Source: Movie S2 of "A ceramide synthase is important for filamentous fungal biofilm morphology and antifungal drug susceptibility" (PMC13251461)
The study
The authors study submerged biofilms of the filamentous fungal pathogen Aspergillus fumigatus. They compare two reference strains, AF293 and CEA10, and delete barA, a gene predicted to encode a ceramide synthase, in each to test what it does in the biofilm.

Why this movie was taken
It follows live biofilm development from before germination, so that growth of the two strains can be measured. Left panel: CEA10 (wild type). Right panel: CEA10 ΔbarA (barA replaced by a drug-resistance marker). Both start as conidia (spores) in static liquid culture at 37°C; no drug treatment is described for this movie. Imaging is by transmitted light, with no fluorescent marker, so grey levels report no specific molecule. Only the bottom 50 µm of the biofilm was imaged. Frames are 10 min apart; the printed clock (h:min after inoculation) runs from 05:00 to 26:10. The scale bar is stated to be 100 µm.

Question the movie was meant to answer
How do the wild-type and ΔbarA strains develop over this period, and do they differ in germination time, hyphal extension, hyphal width or overall growth?

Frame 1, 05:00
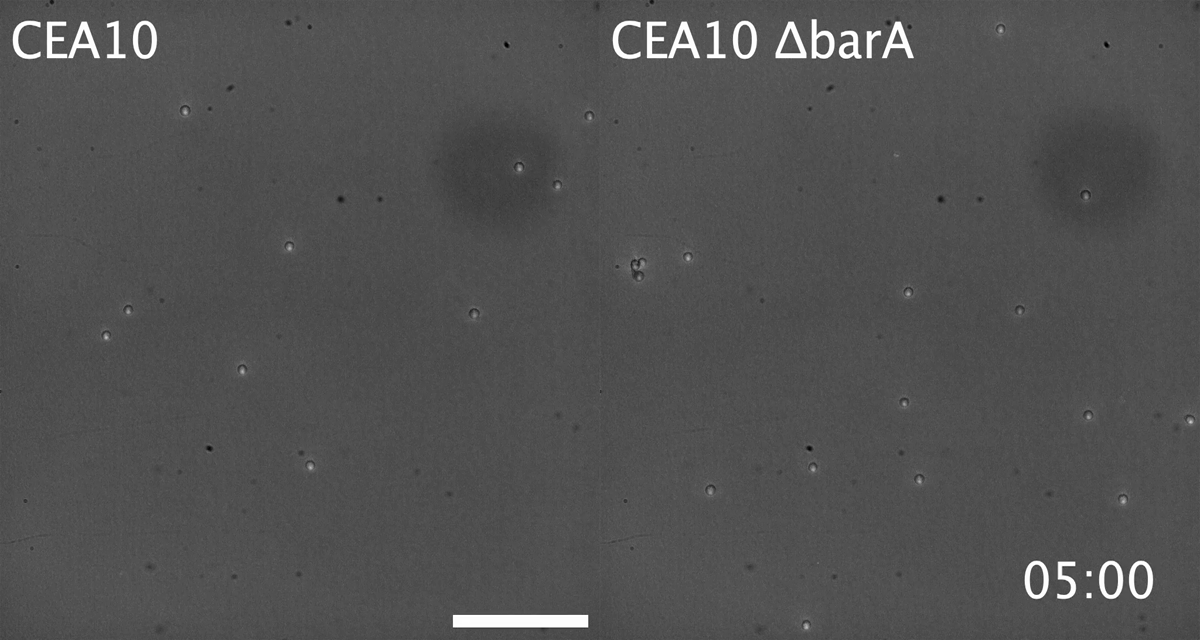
Each Aspergillus fumigatus biofilm here will be built from single conidia that have settled in still medium. At 37°C, a conidium normally breaks dormancy, takes up water and swells isotropically while it restarts metabolism and remodels its wall. It then fixes a polarity site and pushes out a germ tube. Vesicles carrying membrane and wall-synthesizing enzymes feed the tip, so the hypha extends at its apex, then branches and interweaves with others into a biofilm.

The experiment asks whether BarA matters for that sequence. A ceramide synthase joins a fatty acid to a sphingoid base, and work in other fungi links ceramide-derived sphingolipids to polarized growth at the tip. Losing barA could therefore delay germination, slow extension or alter hyphal width, unless another ceramide synthase compensates.

At 05:00 both strains are still ungerminated: every conidium is a round, refractile cell with no visible germ tube. They look several micrometres across, larger than the 2–3 µm typical of dormant spores, so they have probably begun swelling, although bright halos inflate the apparent size. The strains look alike. The mutant field starts with somewhat more conidia, about 16 against 10, including a small clump, so later differences in coverage must be read against that head start.

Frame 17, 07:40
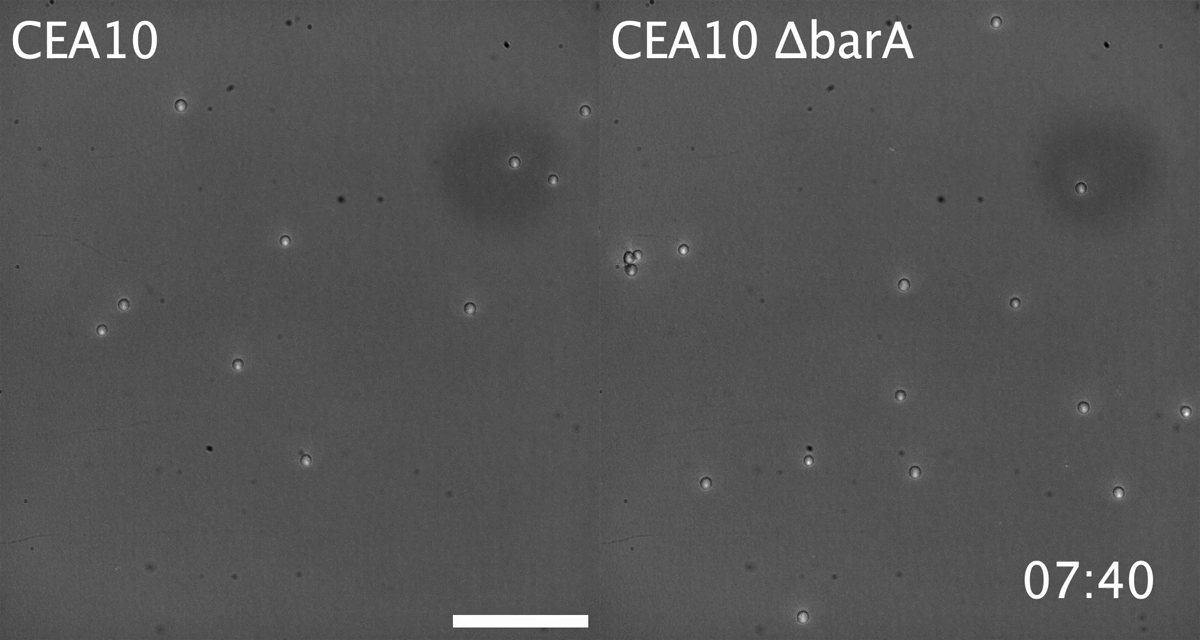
The conidia of both strains are still in isotropic growth. Each one has become modestly larger and more sharply outlined since 05:00 but remains round, and no germ tube is visible by 07:40. The enlargement is gradual, with no abrupt step, and it supports the earlier guess that these spores had already broken dormancy. Underneath, water uptake against a loosened, remodelled wall is probably driving the swelling, while new membrane and wall material is still added all around the surface rather than at one fixed site.

Wild type and ΔbarA swell to a similar extent by eye, so losing BarA does not visibly block activation or this non-polarized growth. Differences between neighbouring conidia within a strain look as large as any between strains. Germination timing is still undecided because neither strain has polarized. All the cells shift together in each field, which is drift rather than movement by the spores.

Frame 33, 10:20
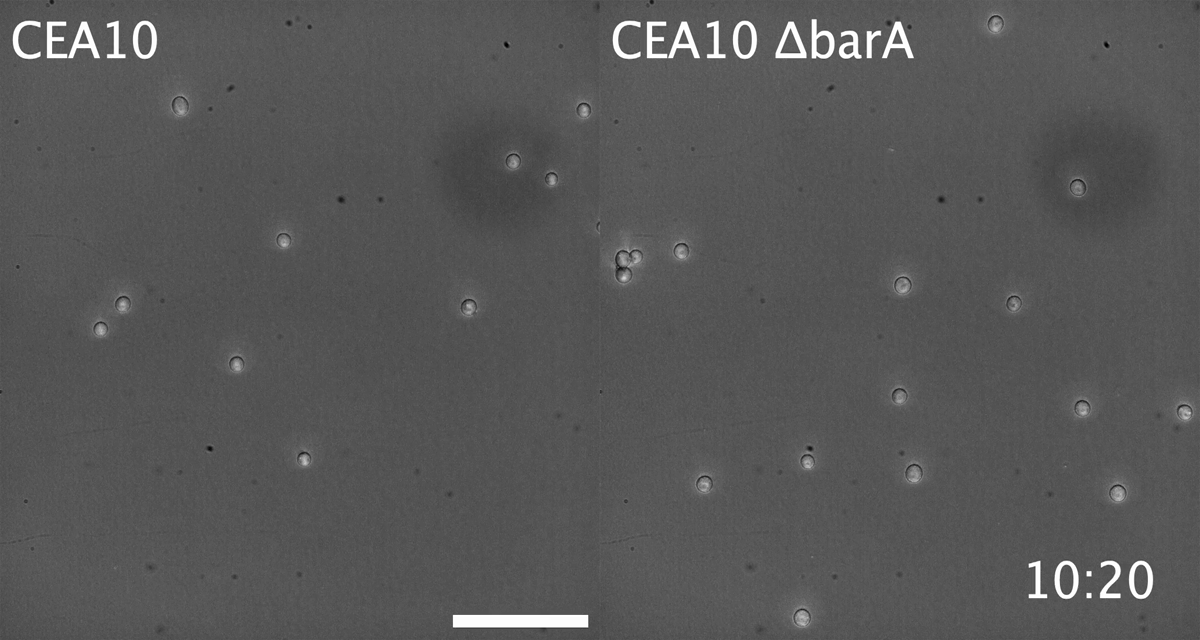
Both strains are still swelling isotropically, and the conidia are now preparing to polarize. Each cell has grown steadily since 07:40, and its compact bright centre has given way in many to a broader, paler, slightly grainy interior inside a clear outline. Water entry and renewed synthesis probably lower the refractive index of the once-dense cytoplasm, although a focus change could add to this. In the mutant clump, the lowest conidium has been displaced outward as its neighbours enlarge, consistent with swelling cells pushing each other apart.

Swelling is uneven within each strain: some ΔbarA conidia are clearly larger than others, and one wild-type cell is large and slightly egg-shaped. That asymmetry may be early polarization, but no unmistakable germ tube is visible in either strain at 10:20. The strains were the same size at 07:40, yet ΔbarA conidia are now about 8% wider on average than wild-type ones. The ranges overlap and there are only 10 to 13 cells per strain, so a slightly faster mutant swelling is possible rather than established. Losing BarA clearly does not prevent swelling.

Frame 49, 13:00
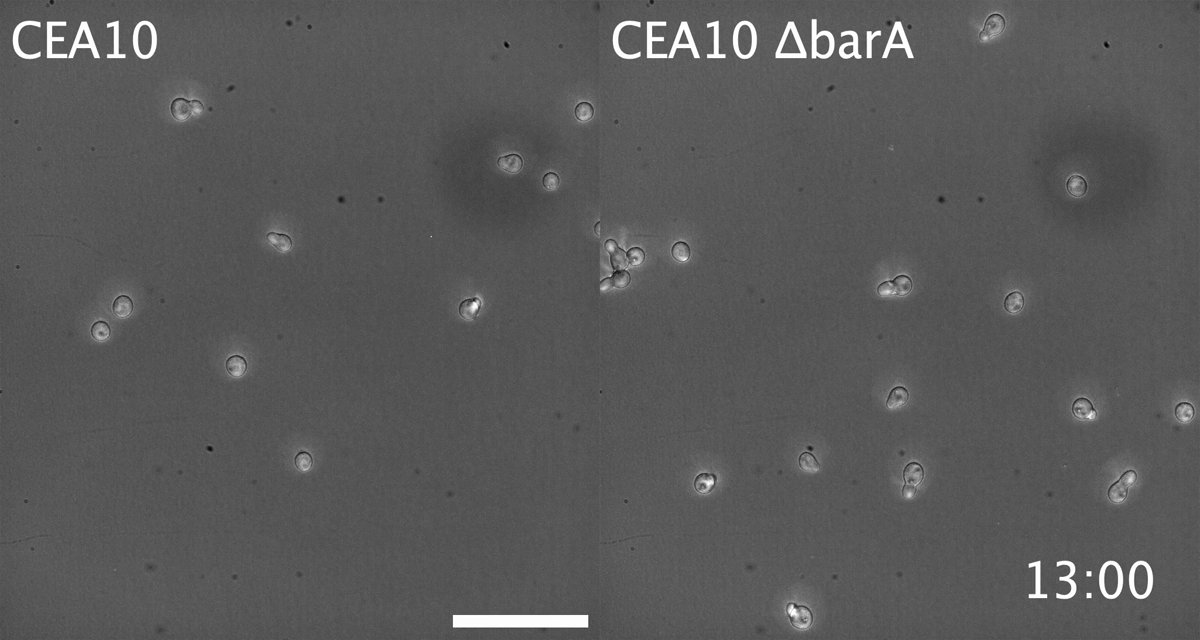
Conidia of both strains have now switched from isotropic swelling to polarized growth. The first ΔbarA cell bulges on one side at about 11:30, two more by 11:40–12:00, and by 13:00 the earliest bulges have become short, blunt germ tubes. The first wild-type cells become pointed almost as early, at about 11:40–12:00. Underneath, a polarity site has probably been fixed, with actin and vesicles now delivering membrane and wall enzymes to one patch. Some bright tips are probably tubes angled out of focus, so their length is underestimated.

At 13:00 about 9 of 13 isolated mutant conidia show a protrusion, plus some in the clump, against about 4 of 10 wild-type cells. BarA is therefore not required to establish polarity, and nothing here suggests a delay, unlike in *A. nidulans*, where a barA null mutant is reported to form germ tubes late (PMC3589345). The mutant's small lead is tentative: the fastest cells of the two strains start within 10–20 min of each other, and the difference lies in how many have followed. In both strains the largest conidia tended to germinate first. The egg-shaped wild-type cell germinated from its side, so its earlier elongation did not mark the polarity site.

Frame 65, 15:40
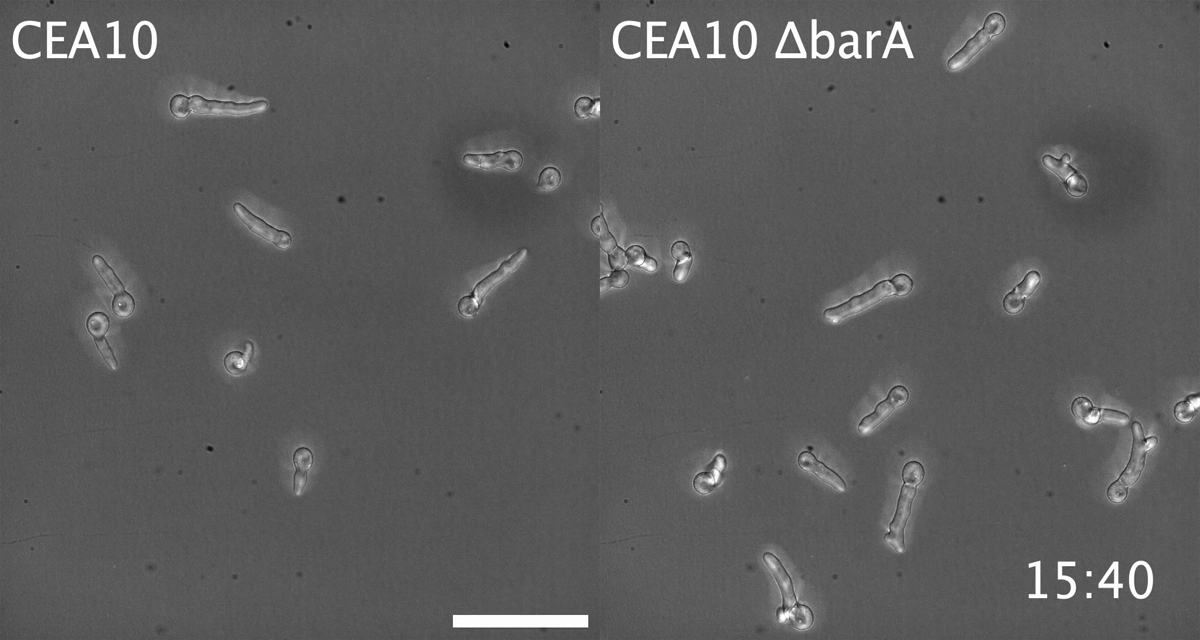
Germlings of both strains are now in sustained apical growth: conidia that carry tubes enlarge only slightly while the tubes lengthen steadily, so new membrane and wall are probably going mainly to the tips. Half of the wild-type conidia had polarized by about 13:30, and by 15:40 nine of 10 carry clear tubes and the tenth is just bulging; all 13 isolated ΔbarA conidia carry tubes. The longest are similar in both strains, roughly five conidial diameters with the spore included, so the mutant's early lead has not become an obvious extension advantage.

Tube shape now separates the strains. Wild-type tubes are slender and tend to taper to one tip, whereas many ΔbarA tubes are broader and blunter. One mutant apex bears a side lobe by 15:10 and is forked by 15:40, when a second is flared and split and a third carries a side bud. Another mutant conidium has begun a second tube next to its first. This suggests that BarA loss loosens confinement of growth to a single apical site. In *A. nidulans*, a barA null mutant fails to maintain a stable axis of polarity (PMC3589345), and *Fusarium* germ tubes lacking the homologue are wider and often lack a clear Spitzenkörper, the vesicle cluster that feeds the tip (PMC3084840). Normal early branching remains possible with so few cells.

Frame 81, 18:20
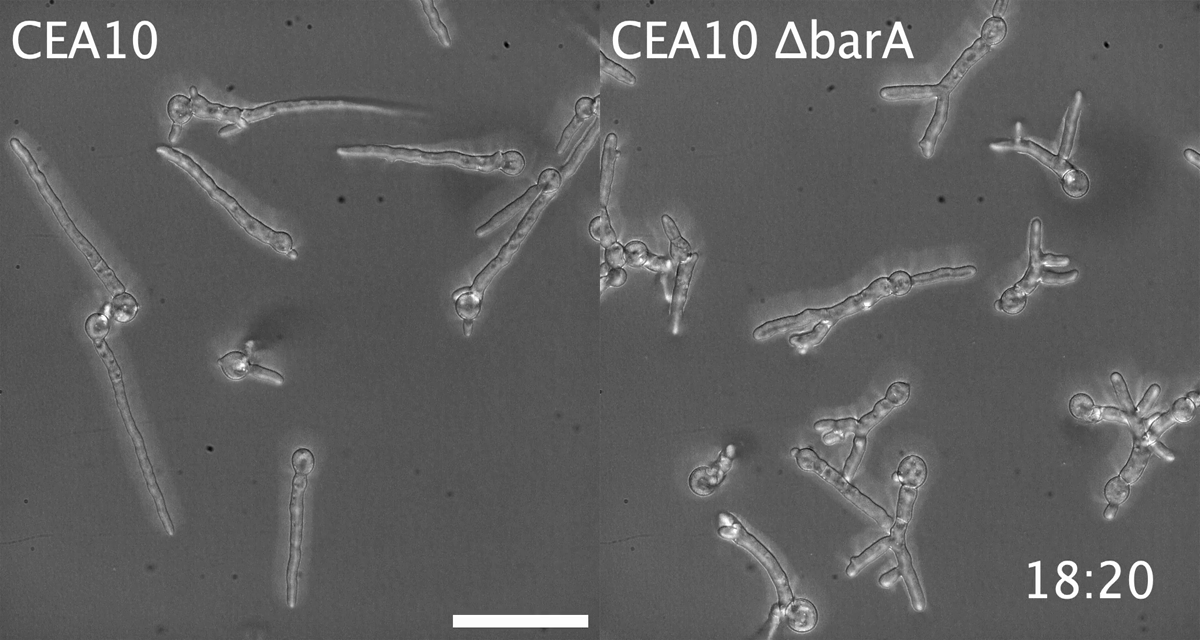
The two strains now spend their apical growth differently. Wild-type germlings mostly keep one dominant tip: the three fastest tubes each add about 110–130 µm after 15:40, a three- to six-fold lengthening, staying straight and slender, and one well-followed tip reaches 50–60 µm/h from 17:00. Their new side buds arise mainly at or near the conidium. ΔbarA apices repeatedly split: several are forked by 16:10–16:30, and by 18:20 most mutant germlings carry two or more short arms, some lobed again. The longest mutant axes add only about 40–55 µm, probably because vesicle and wall-enzyme supply is shared among competing tips. Total growth may therefore differ less than spread. First-formed mutant tubes are also roughly a third wider than wild-type ones, although some of their later tubes are as narrow.

Recurrence across isolated cells makes chance early branching an unlikely explanation and strengthens the idea that BarA helps confine growth to one apical site, possibly through ceramide-dependent membrane organization. Polarity itself persists, since each arm still elongates as a tube. Conidia of both strains enlarge again behind their tubes, most strongly in some mutant cells, so non-polarized expansion has not fully stopped. Cross-lines in tubes of both strains, first clear in one mutant tube by 17:00, are probably septa.

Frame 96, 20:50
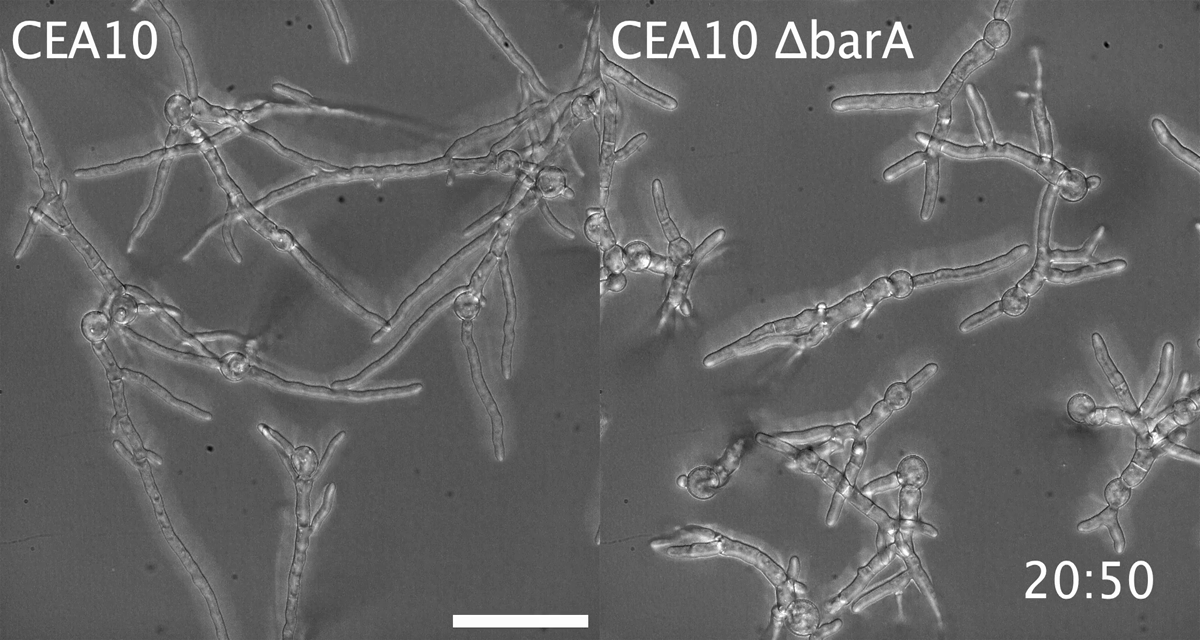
Wild-type germlings are now changing from single axes into a branching network. Old conidia send out further germ tubes, often opposite the first, and lateral branches arise well behind the tips. These new tips probably draw on the cytoplasm and vesicle supply built up in older compartments. Two newer wild-type tubes, one from a slow starter, each gain about 100 µm between 18:20 and 20:50, or roughly 40 µm/h averaged from their start, while an older leading tube runs at 50–60 µm/h before it leaves the field. By 20:50 hyphae cross throughout the field, although crossings alone do not show fusion.

ΔbarA also adds branches, but its colonies stay compact and stubby. Its better-resolved leading tips gain roughly 35–55 µm, and new forks appear. Some arms run unsplit, so BarA loss makes single-tip growth less stable without abolishing it. Growth now covers about a third of each field: the mutant, which started with more conidia, had covered more until about 20:00, and the wild type has just caught up. Wild-type hyphae therefore reach further per germling, but the covered area does not yet differ. Out-of-focus growth and hyphae entering from outside still prevent a biomass comparison.

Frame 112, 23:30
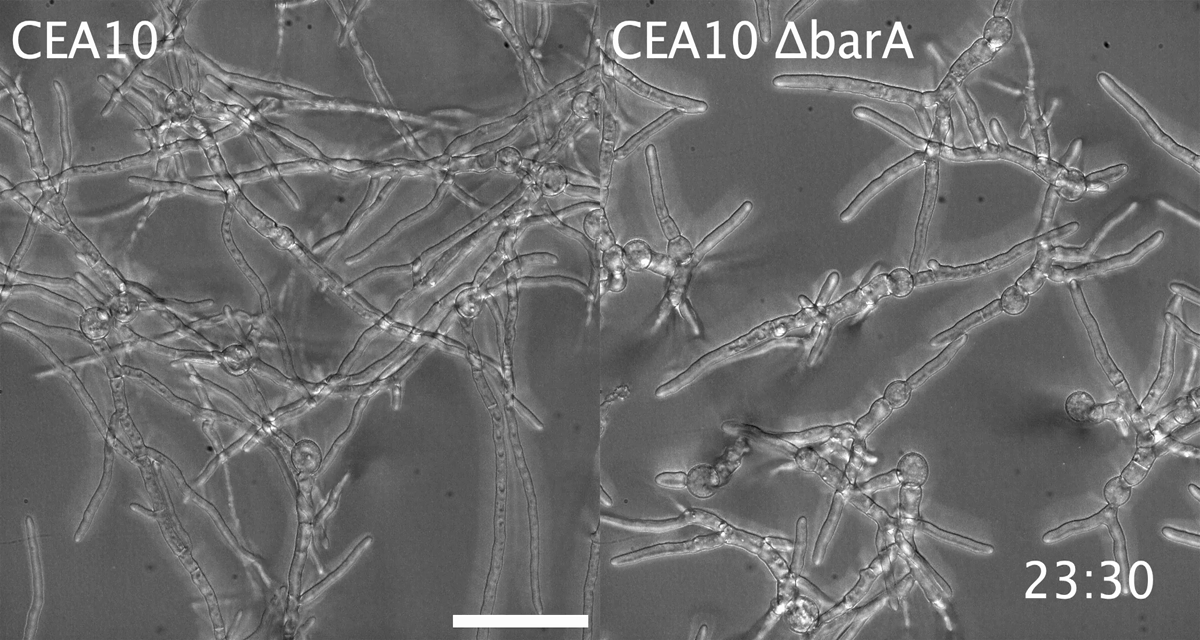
Wild-type growth now accelerates into network filling, mainly because tip number rises. New tubes emerge from the old conidia and adjoining compartments from about 21:20–21:40, and by 22:40–23:30 they form sheaves of near-parallel hyphae. Meanwhile, one easily followed tip, which had averaged about 40 µm/h since it budded, advances at about 60 µm/h until 22:10. That only matches the older leading tube at 18:20–19:30, so tips probably reach a mature speed and then hold it while their numbers multiply. Mature compartments probably now export enough cytoplasm and vesicles to sustain many apices. Some hyphae fade out of focus as they leave the plane, so total growth is probably underestimated.

ΔbarA keeps extending without this takeoff: several followed tips gain only about 40–50 µm in 2 h 40 min, roughly 15–20 µm/h. Cover of the field nearly doubles in the wild type, to about 60%, but reaches only about 47% in the mutant. Many earlier fork arms now lengthen as blunt, fairly straight tubes, often broader than wild-type hyphae. Few apices clearly split, and new mutant tips instead arise largely as lateral branches behind them, including a star of short branches at one old fork. Abnormal apices can therefore stabilize without BarA. Mutant colonies begin to reach one another, but large spaces remain despite their higher starting number.

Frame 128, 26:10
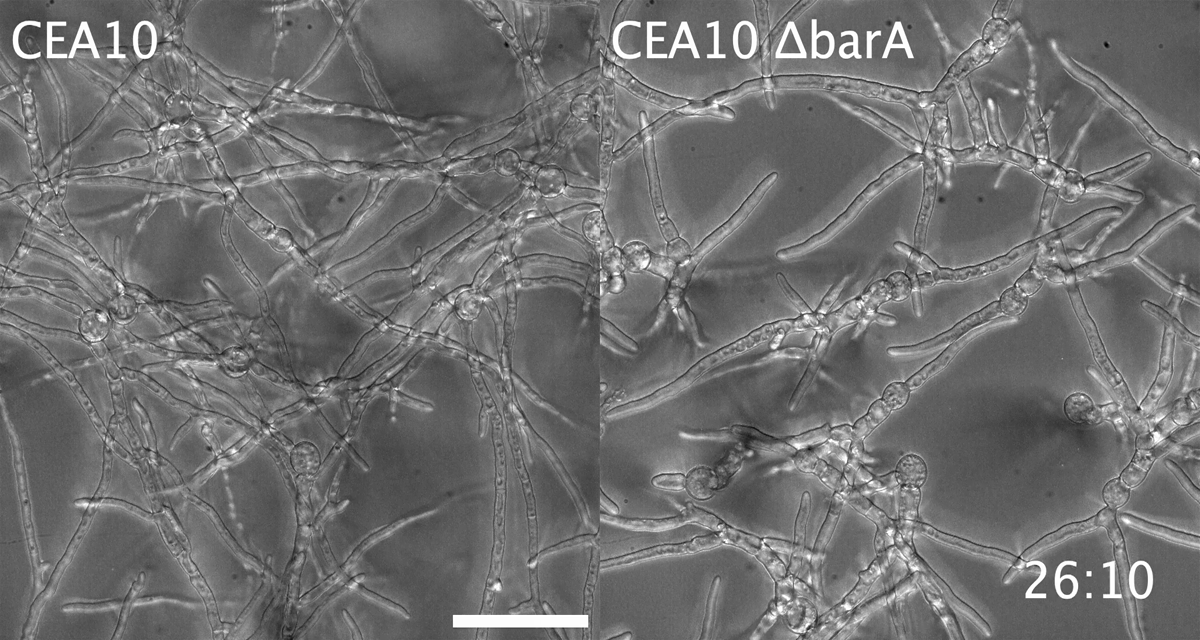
The wild-type mesh is now close to filling the imaged plane, and its tips behave differently according to where they grow. Long tubes crossing open space still run at about 60–70 µm/h until they reach the field edge at about 24:20–24:50. Short side branches inside the mesh slow: one falls from about 20 µm/h before 24:50 to less than 10 µm/h by the end, and a second slows similarly. Crowding may be depleting oxygen or nutrients there, since *A. fumigatus* biofilms are known to develop steep oxygen gradients (PMC9040767). Not every apparent stop is real, however. One tip seems to halt at about 24:40, but a blurred continuation shows that it has turned out of the plane and keeps growing. Visible cover therefore levels off at about two-thirds of the field, while growth out of plane goes uncounted.

ΔbarA keeps a slow pace of roughly 10–20 µm/h in followed tips, and its cover still creeps up to about 56%. Its arms now reach neighbouring colonies, though contact does not prove fusion, and open spaces remain. Some leading apices look more tapered, suggesting partial recovery of focused growth without BarA.

Overall, BarA loss does not detectably delay germination here. It leads to split apices, broader hyphae, slower spread and a sparser network, all from one field per strain.

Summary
Each *A. fumigatus* biofilm grows from separate conidia that swell, choose a polarity site and then extend at hyphal tips, probably fed by vesicles carrying membrane and wall enzymes. Both strains swelled isotropically from 05:00 to beyond 10:20. The first bulges appeared at about 11:30 in ΔbarA and 11:40–12:00 in the wild type, and tubes lengthened by 15:40.

The strains then diverged. Wild-type germlings kept one dominant apex, then added lateral branches and second tubes from old conidia (20:50). New sheaves of hyphae filled the mesh from about 21:20; some short side branches slowed after about 24:50, while long tubes kept their speed until they left the field. ΔbarA apices began to flare and fork by 15:10–15:40, and by 18:20 most germlings were short and multi-armed. Their arms later lengthened as blunt, mostly unsplit tubes with lateral branches, reaching neighbouring colonies in an open network by 26:10. BarA therefore seems dispensable for establishing polarity but needed to keep growth stably confined to one apex, probably through ceramide-dependent membrane organization: related mutants lose the sterol-rich domain at the hyphal tip (PMC3084840).

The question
The movie answers partly.
- Germination: no delay in ΔbarA. It led at 13:00 (about 9 of 13 isolated conidia against 4 of 10), but the first cells started within 10–20 min of each other. The companion AF293 pair shows no obvious mutant lead, so faster germination cannot be claimed.
- Extension: longest tubes similar at 15:40; then followed leading wild-type tips ran at about 50–70 µm/h against 15–20 µm/h in ΔbarA (18:20–23:30). Only short wild-type side branches clearly slowed late.
- Width: first-formed ΔbarA tubes are roughly a third wider at 18:20, though some later ones are narrow.
- Overall growth: ΔbarA covered more area until about 20:00, equal area at 20:50, and less afterwards (about 47% against 60% at 23:30; 56% against 67% at 26:10), despite more starting conidia. Overlap and growth out of plane hide biomass, most of all in the wild type.

One field per strain, without a complemented mutant, limits certainty, although the AF293 pair shows similar forked, compact mutant growth. Cells look large for this species against the stated scale bar, so absolute rates are provisional; comparisons between strains hold if both share that scale.

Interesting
1. ΔbarA apices split early, but many arms later run unsplit and branch from behind (15:40–18:20, then 23:30–26:10). A second ceramide synthase, as in *A. nidulans* (PMC3084840), or a change in membrane lipids may partly compensate. The splitting is clear; the recovery is moderately certain and its cause a guess. Test: track splits per tip, image polarisome and sterol-rich-domain reporters, profile sphingolipids over time, and complement barA.

2. Old conidia enlarge again after germinating in both strains, with some ΔbarA cells strongly enlarged by 18:20 and one clear wild-type cell nearly doubling in diameter by 22:10. Vacuoles may expand under turgor, or wall synthesis may continue away from the tips, perhaps more in the mutant. The enlargement is clear; a strain difference in its extent is uncertain. Test: measure volumes in z-stacks with wall-synthesis and vacuole dyes, with and without osmotic support.

3. Wild-type hyphae form new tubes and near-parallel sheaves around old conidia, while short branches inside the mesh later slow (21:20–26:10). Older compartments may supply many apices until local oxygen falls. The sheaves are clear; the oxygen link is speculative, since long tubes in open space kept their speed and one apparently halted tip had only turned out of the plane. Test: full-depth imaging with oxygen sensors, and altered oxygen supply.

